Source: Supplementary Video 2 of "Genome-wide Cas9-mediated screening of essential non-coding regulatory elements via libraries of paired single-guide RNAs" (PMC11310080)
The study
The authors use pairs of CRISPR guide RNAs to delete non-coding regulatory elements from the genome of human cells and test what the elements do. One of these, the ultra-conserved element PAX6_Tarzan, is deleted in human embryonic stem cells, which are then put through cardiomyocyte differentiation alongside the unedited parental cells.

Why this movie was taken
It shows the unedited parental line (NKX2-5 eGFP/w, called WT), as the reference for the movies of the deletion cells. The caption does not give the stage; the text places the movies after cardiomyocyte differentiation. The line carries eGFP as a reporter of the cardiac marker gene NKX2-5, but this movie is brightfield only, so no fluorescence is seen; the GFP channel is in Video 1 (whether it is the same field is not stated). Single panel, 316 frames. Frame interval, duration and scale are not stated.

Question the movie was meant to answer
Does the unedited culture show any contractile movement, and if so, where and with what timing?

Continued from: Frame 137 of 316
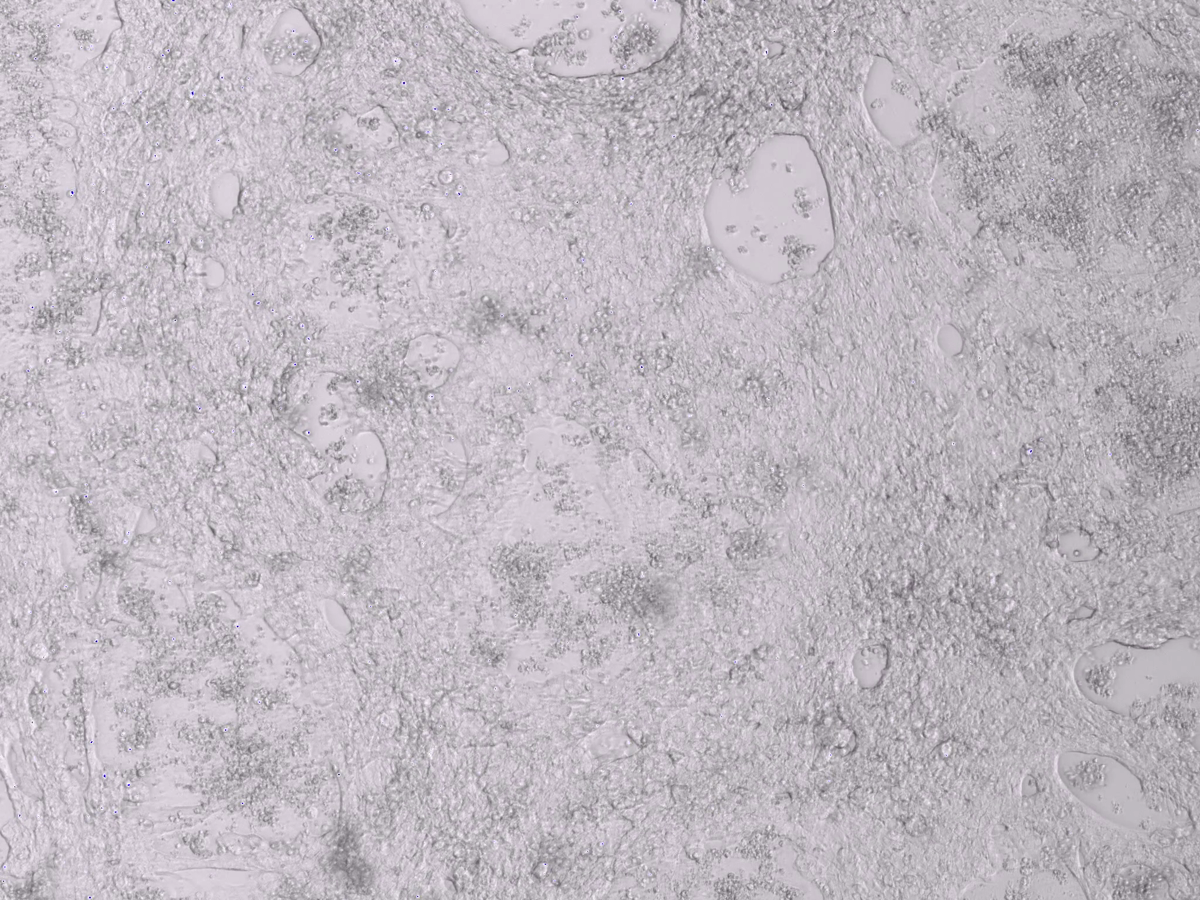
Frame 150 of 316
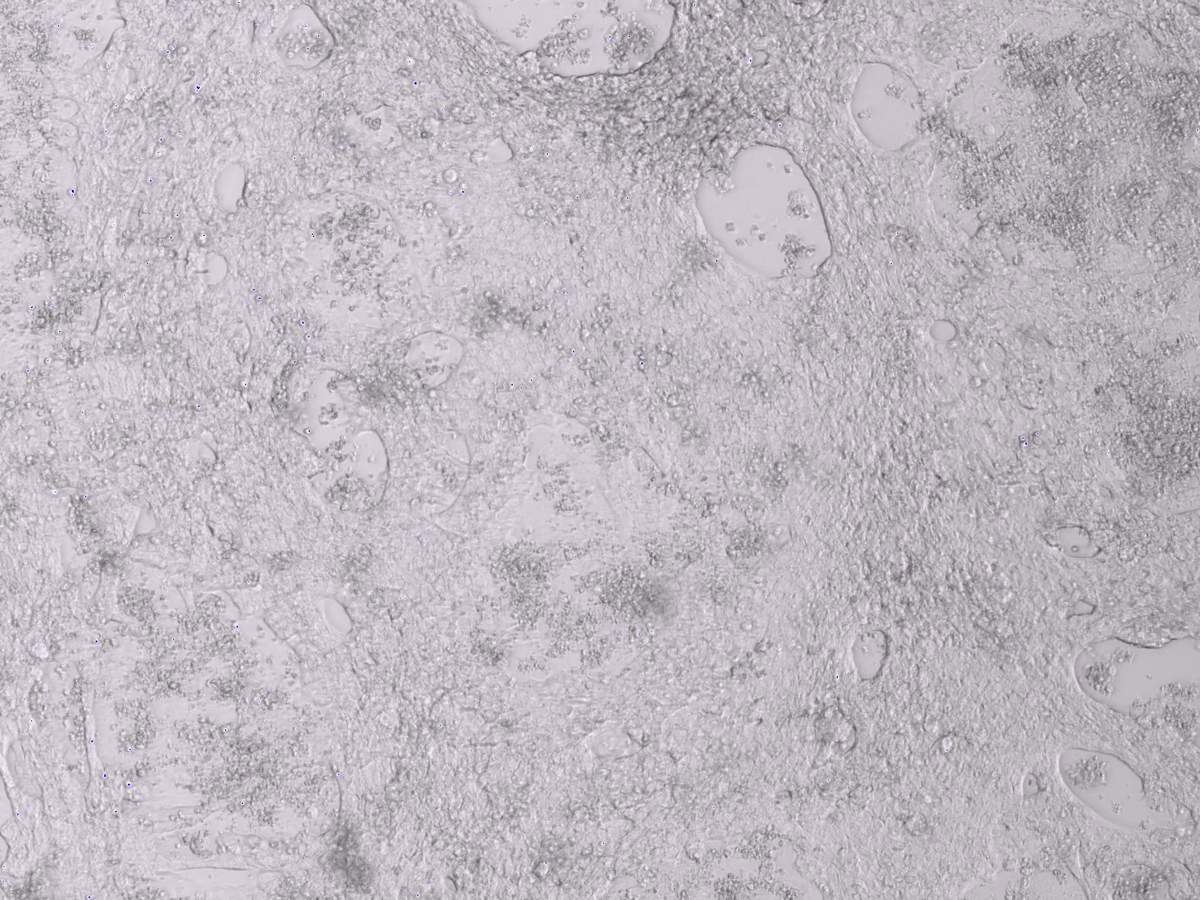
The dense upper tract is shortening again, completing the step that follows the upper-margin pull. Packing sweeps along it from the end nearest the upper margin, through its middle at about 137 to its far end at about 141. The notched gap's upper rim leaves its limit from about 138–140 and skews back toward the tract, farther than the small cells inside the gap, while the neighbouring gap widens. Small gaps on the far flank also shift toward the tract, so tissue again converges on it, supporting active contraction.

The front is moving down the near flank at the same time. Tissue beside and above the round gap tightens by about 138–144, the round gap finishes rising by about 143–146, and tissue below it packs visibly by 148–150. The flank is thus reached along its own strip of tissue beside the notched gap, rather than after the tract has finished.

The same order recurs about 68 frames after the second beat, strengthening the case for a stable pacemaker and a fixed pair of routes through coupled cardiomyocytes. The lower-left tissue does not move.

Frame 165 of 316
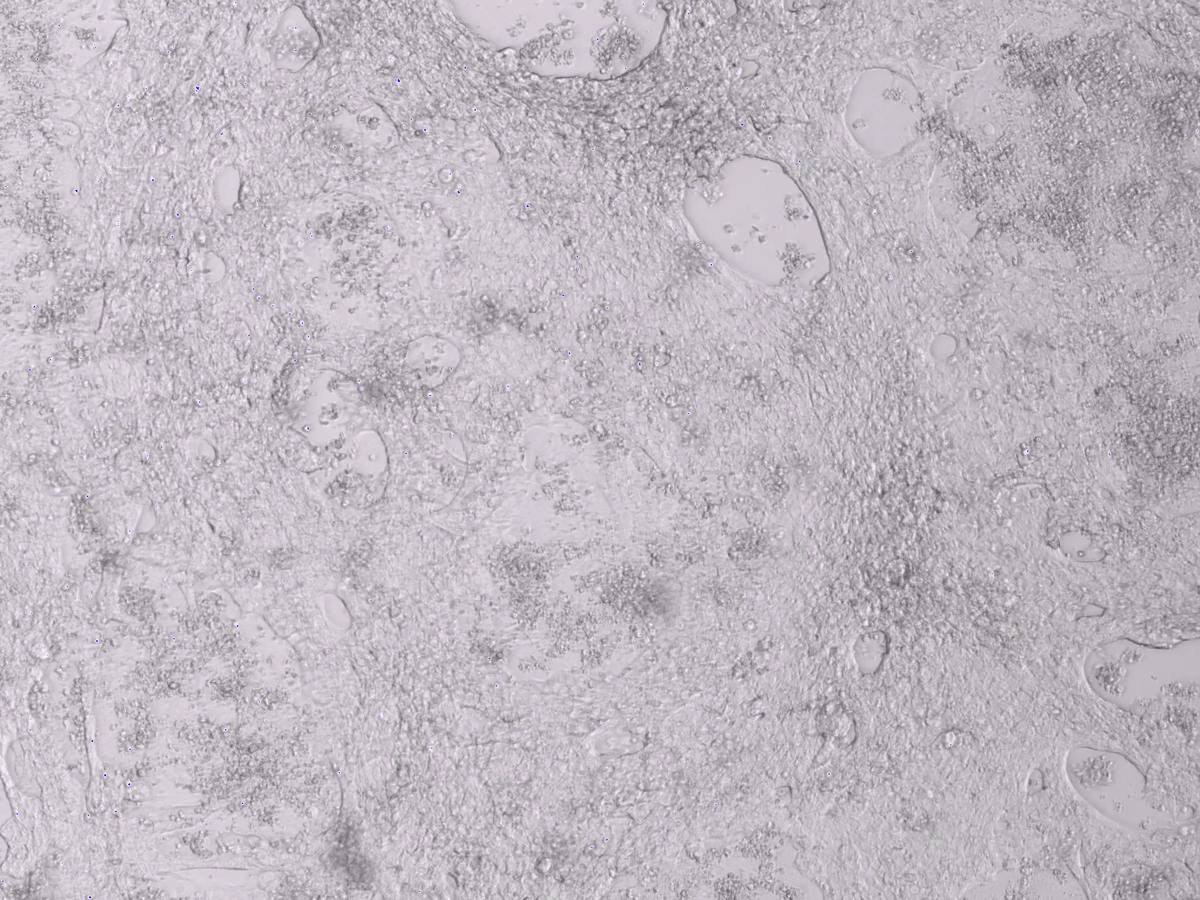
The near flank is now contracting along its length as the upper tract lets go. Tissue below the round gap packs fastest at about 150–157, while the upper tract is still compact, and by 163–165 it is densest farther down as the upper tract loosens. The round gap descends while the small gap just below rises until about 162, so this tissue draws in from both ends, as expected of active shortening with recoil added. The notched gap's upper rim slides back toward rest.

The far-flank gaps turn back in order, the upper ones at about 151 and lower ones by 157–163, so the front again seems to run down that side too, with smaller movement.

The same steps came about 68–69 frames earlier, again with overlap. This supports excitation following fixed routes through coupled cardiomyocytes.

Gaps near the far-right margin move outward from about 156 to 164, several times farther than in the previous beat, and tissue between them and the flank is stretched. Cardiomyocytes at or beyond that edge may be shortening at the same time, although this source is a guess. The lower-left tissue does not move.

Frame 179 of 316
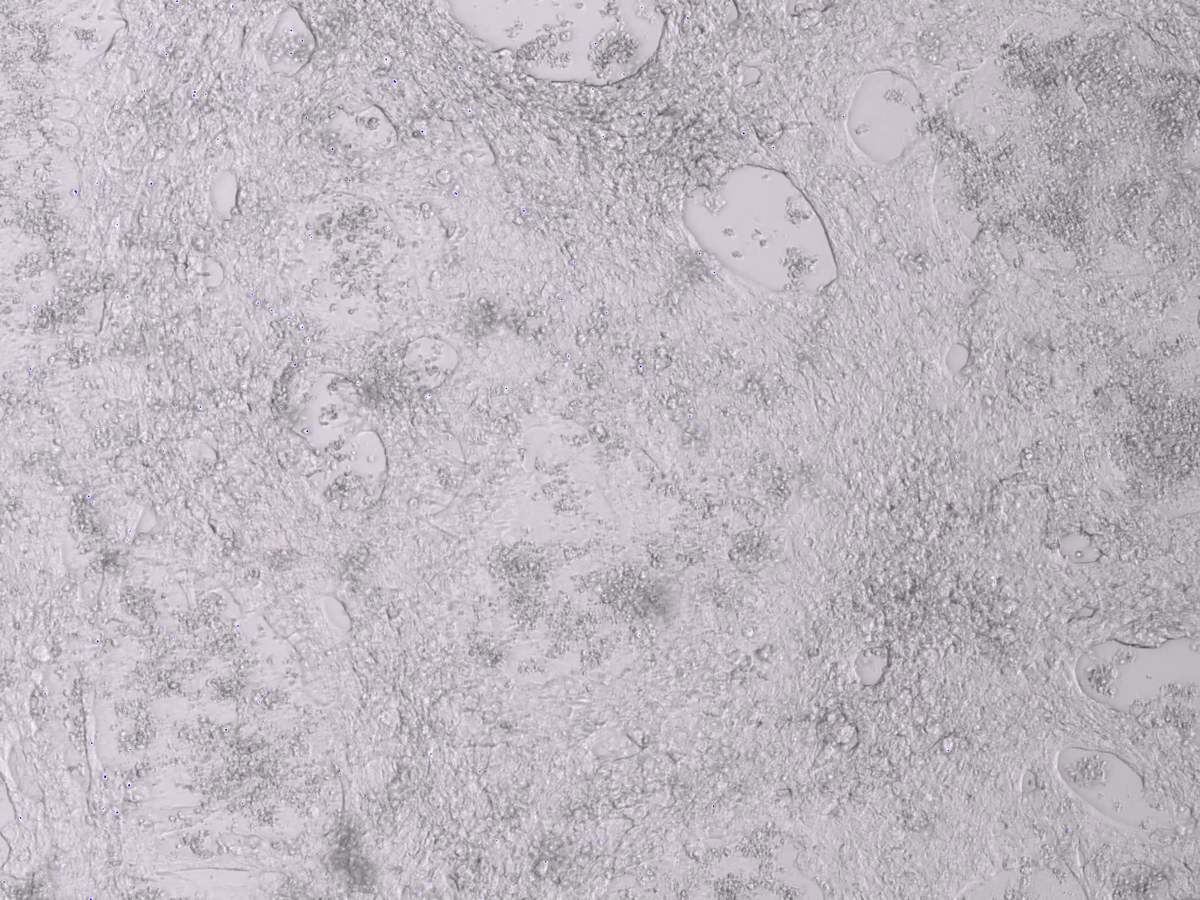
The contraction is now leaving the lower flank, and the sheet is relaxing towards rest for a third time. The upper part of the packed flank loosens by about 167–170, while its lower part stays compact longer and is only spreading and lightening by 179. The small gap just below moves away as that tissue lets go, mostly before 174. The notched gap's upper rim and the round gap keep returning from the upper tract, fast until about 170 and then slowly, as expected if cross-bridges have largely detached and elastic recoil is running down.

The same phase occurred at about 98–111, so relaxation also repeats after roughly 65–70 frames, keeping its order as well as its timing.

The gaps near the far-right margin now reverse and drift towards the flank, mainly after 170. With the flank already loosening, release of a transient pull from beyond the field is the likelier cause, although late shortening at the flank's edge could contribute. The lower-left tissue remains nearly still.

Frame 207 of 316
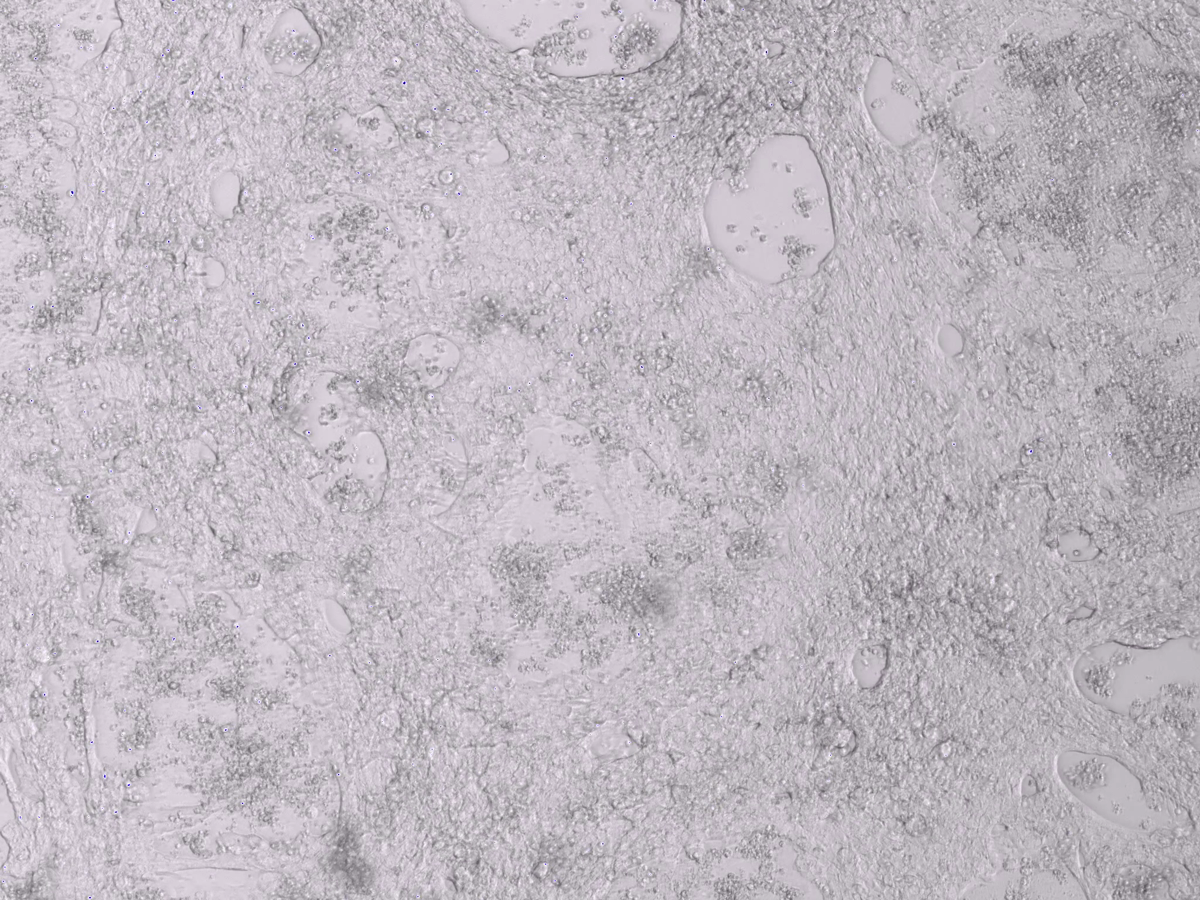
The sheet has rested and started a fourth pull on schedule, the strongest evidence so far for a regular pacemaker. Tissue is almost still until about 186, creeps toward the upper margin by 193, and quickens from about 196 to 202. Fast movement began near 58, 126 and now 196, giving intervals of about 68 and 70 frames.

The pull also starts in the same place. The strip near the upper margin, between the largest gap and the notched gap's neighbour, packs fastest at about 200. The notched gap's upper rim slides toward it, carrying the clusters near it part of the way, the neighbouring gap narrows, the largest gap's near edge is drawn the same way, and a small gap reopens on the upper tract's far side. Cardiomyocytes in or near this strip are therefore still the likely first movers.

By 207 the front has entered the upper tract, whose nearer end and middle are packing while its far end is only beginning to, after being stretched. It has also entered the strip beside the notched gap, and the round gap has risen while the lower flank stays loose, as expected if that tissue activates later. The lower-left tissue does not move.

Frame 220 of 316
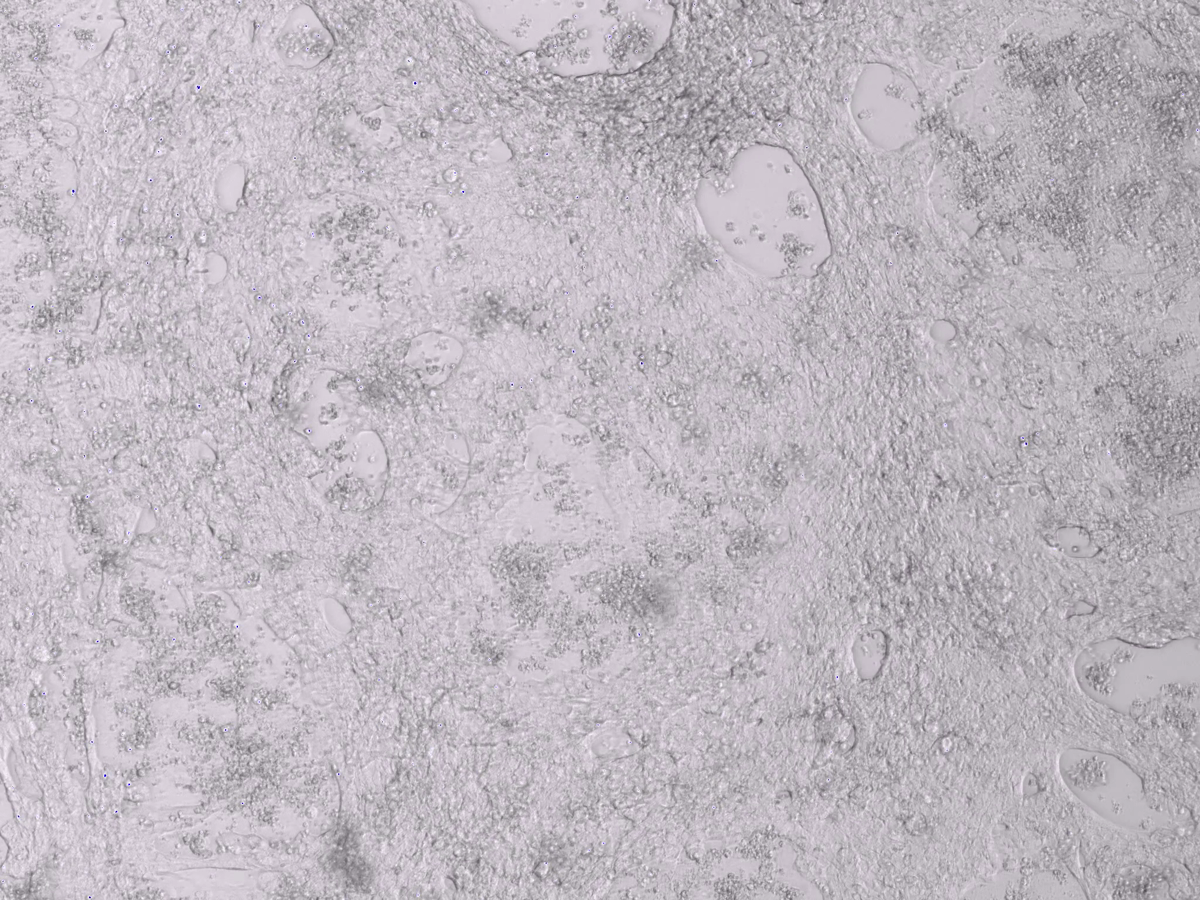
The fourth beat has moved on from the upper margin into the upper tract and the near flank together. Packing crosses the tract's middle at about 207 and reaches its far end by about 211, and the whole tract is densest by 218–220. The notched gap's upper rim holds near its limit until about 210, then skews toward the tract. The neighbouring gap widens, and small gaps on the far flank move in too, so tissue again converges on cells that are probably shortening.

The tract's middle packed fastest at about 69, 137 and now 207, giving intervals of 68 and 70 frames. That extends the regular timing from beat onset to a later step, as expected if conduction delay is stable.

On the near flank, tissue beside the round gap tightens by about 214. The gap finishes rising at about 214–217 and becomes shorter along the flank, as its lower edge rises more than its upper edge. Tissue below it packs by about 218–220, so the flank is probably contracting while the tract is still tight; it follows its own route from the upper margin rather than waiting for the tract. The lower-left tissue does not move.

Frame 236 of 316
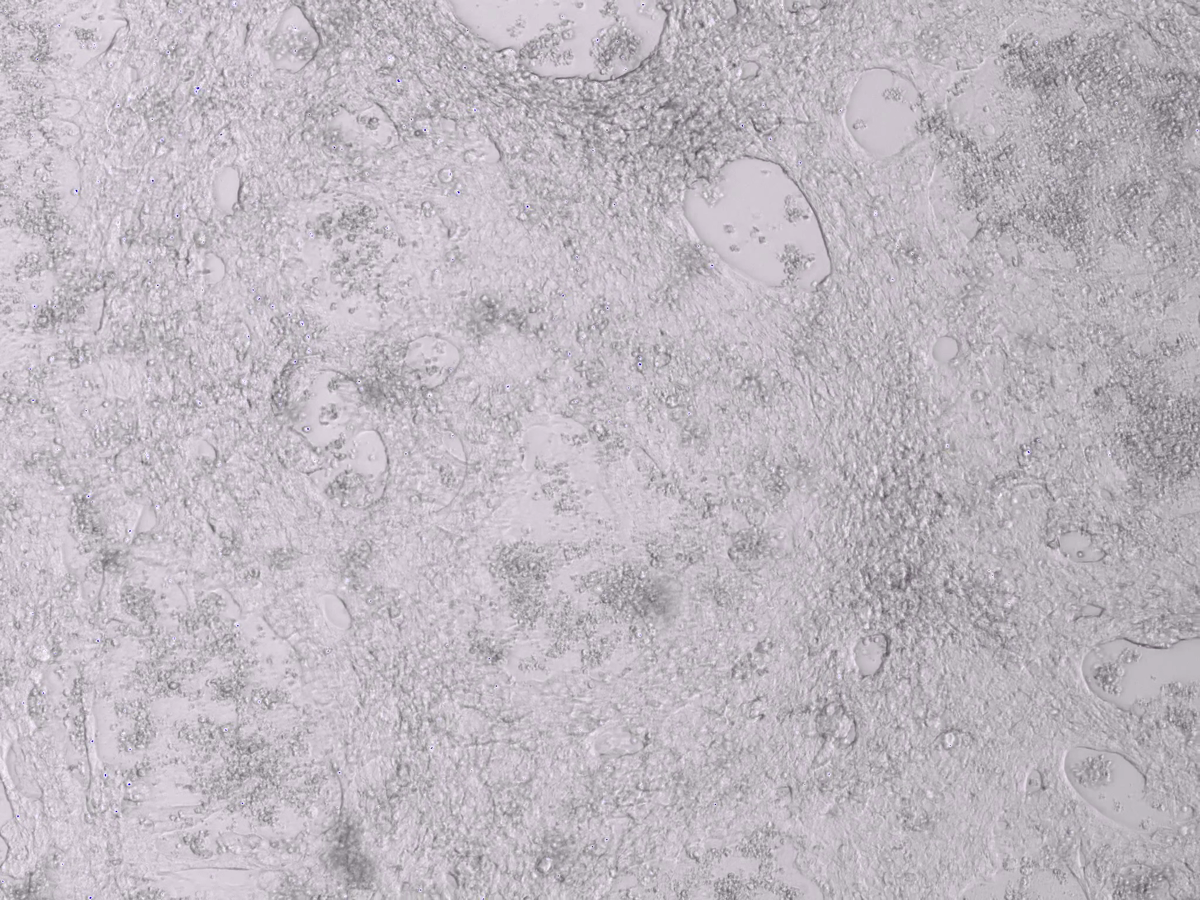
The near flank is contracting along its length, so the fourth beat has followed the same routes as the earlier ones. Flank tissue packs fastest at about 220–227, while the upper tract is still compact, and by 233–236 the densest zone lies farther down as the upper tract loosens. The notched gap's upper rim slides back, and the far-flank gaps turn away from the tract in order, at about 221 for the upper ones and 227–232 for those lower down.

The middle of the flank packed fastest at about 83, 150 and 220, each time some 13–14 frames after the tract's middle, as expected if coupled cardiomyocytes conduct with a stable delay. The round gap descends and lengthens, its lower edge moving farther than its upper edge, so the compression seen at 220 has given way to a downward pull. The small gap just below rises until about 232 and only then begins to return, so the packed tissue draws in from both ends.

Gaps near the far-right margin again shift outward until about 234, so tissue at or beyond that edge probably pulls at the same time. The lower-left tissue does not move.

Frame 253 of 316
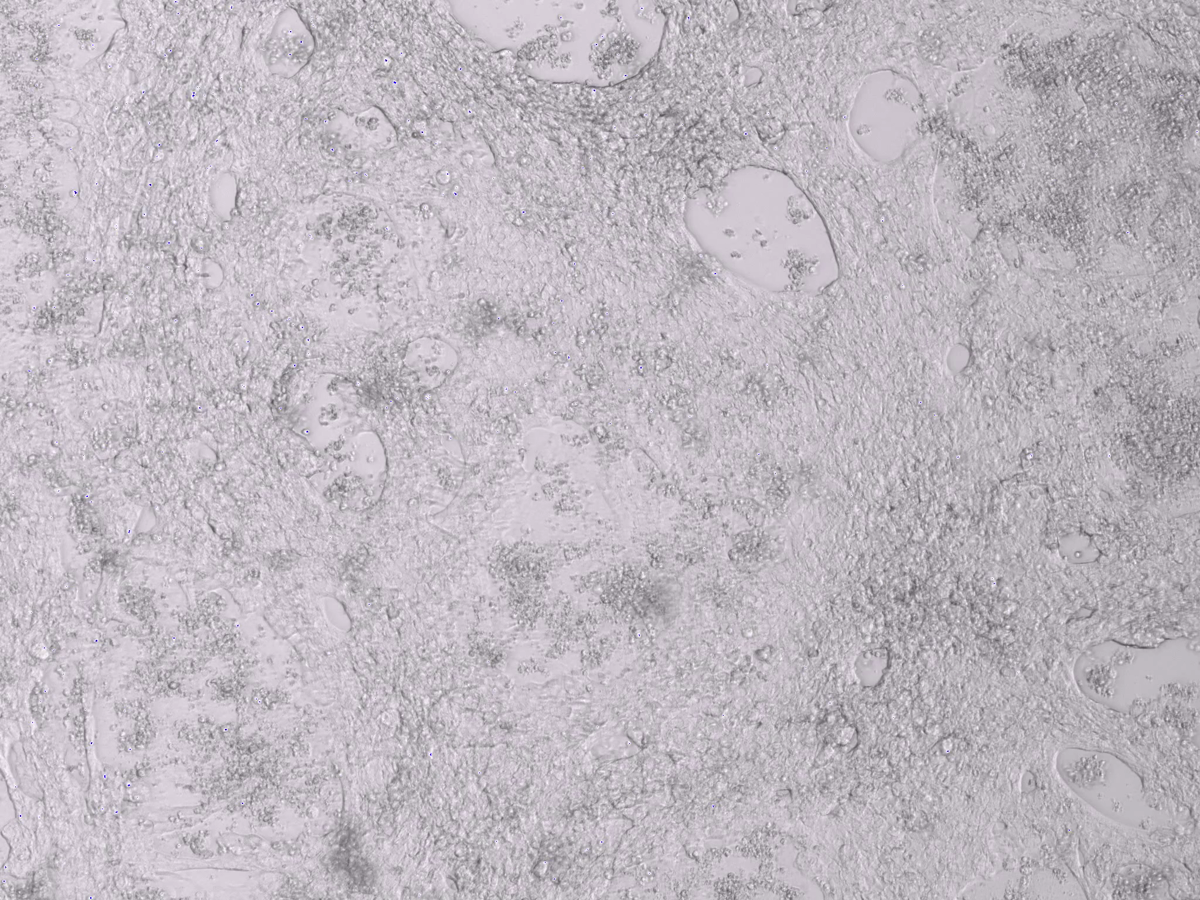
The near flank is now releasing, bringing the sheet towards rest after its fourth beat. Its upper part loosens by about 239–242, while its lower part stays compact until about 245–247 and is spread and lighter by 253. Calcium removal and cross-bridge detachment probably follow the activation order.

The gap just below moves away as this tissue lets go, mostly before 245. The notched gap's upper rim and the flank's round gap return from the upper tract, then slow as recoil runs down. Loosening began near 98, 168 and 240, so relaxation keeps the same spacing of about 70 frames as contraction.

The far-right gaps drift back toward the flank steadily from about 236 and are halfway home by 242, alongside the flank's own loosening. The end of a pull from tissue at or beyond that edge fits this, but elastic return would look the same, so the timing does not separate them. The lower-left tissue does not move. If the rhythm holds, the next fast pull should start near 264–268.

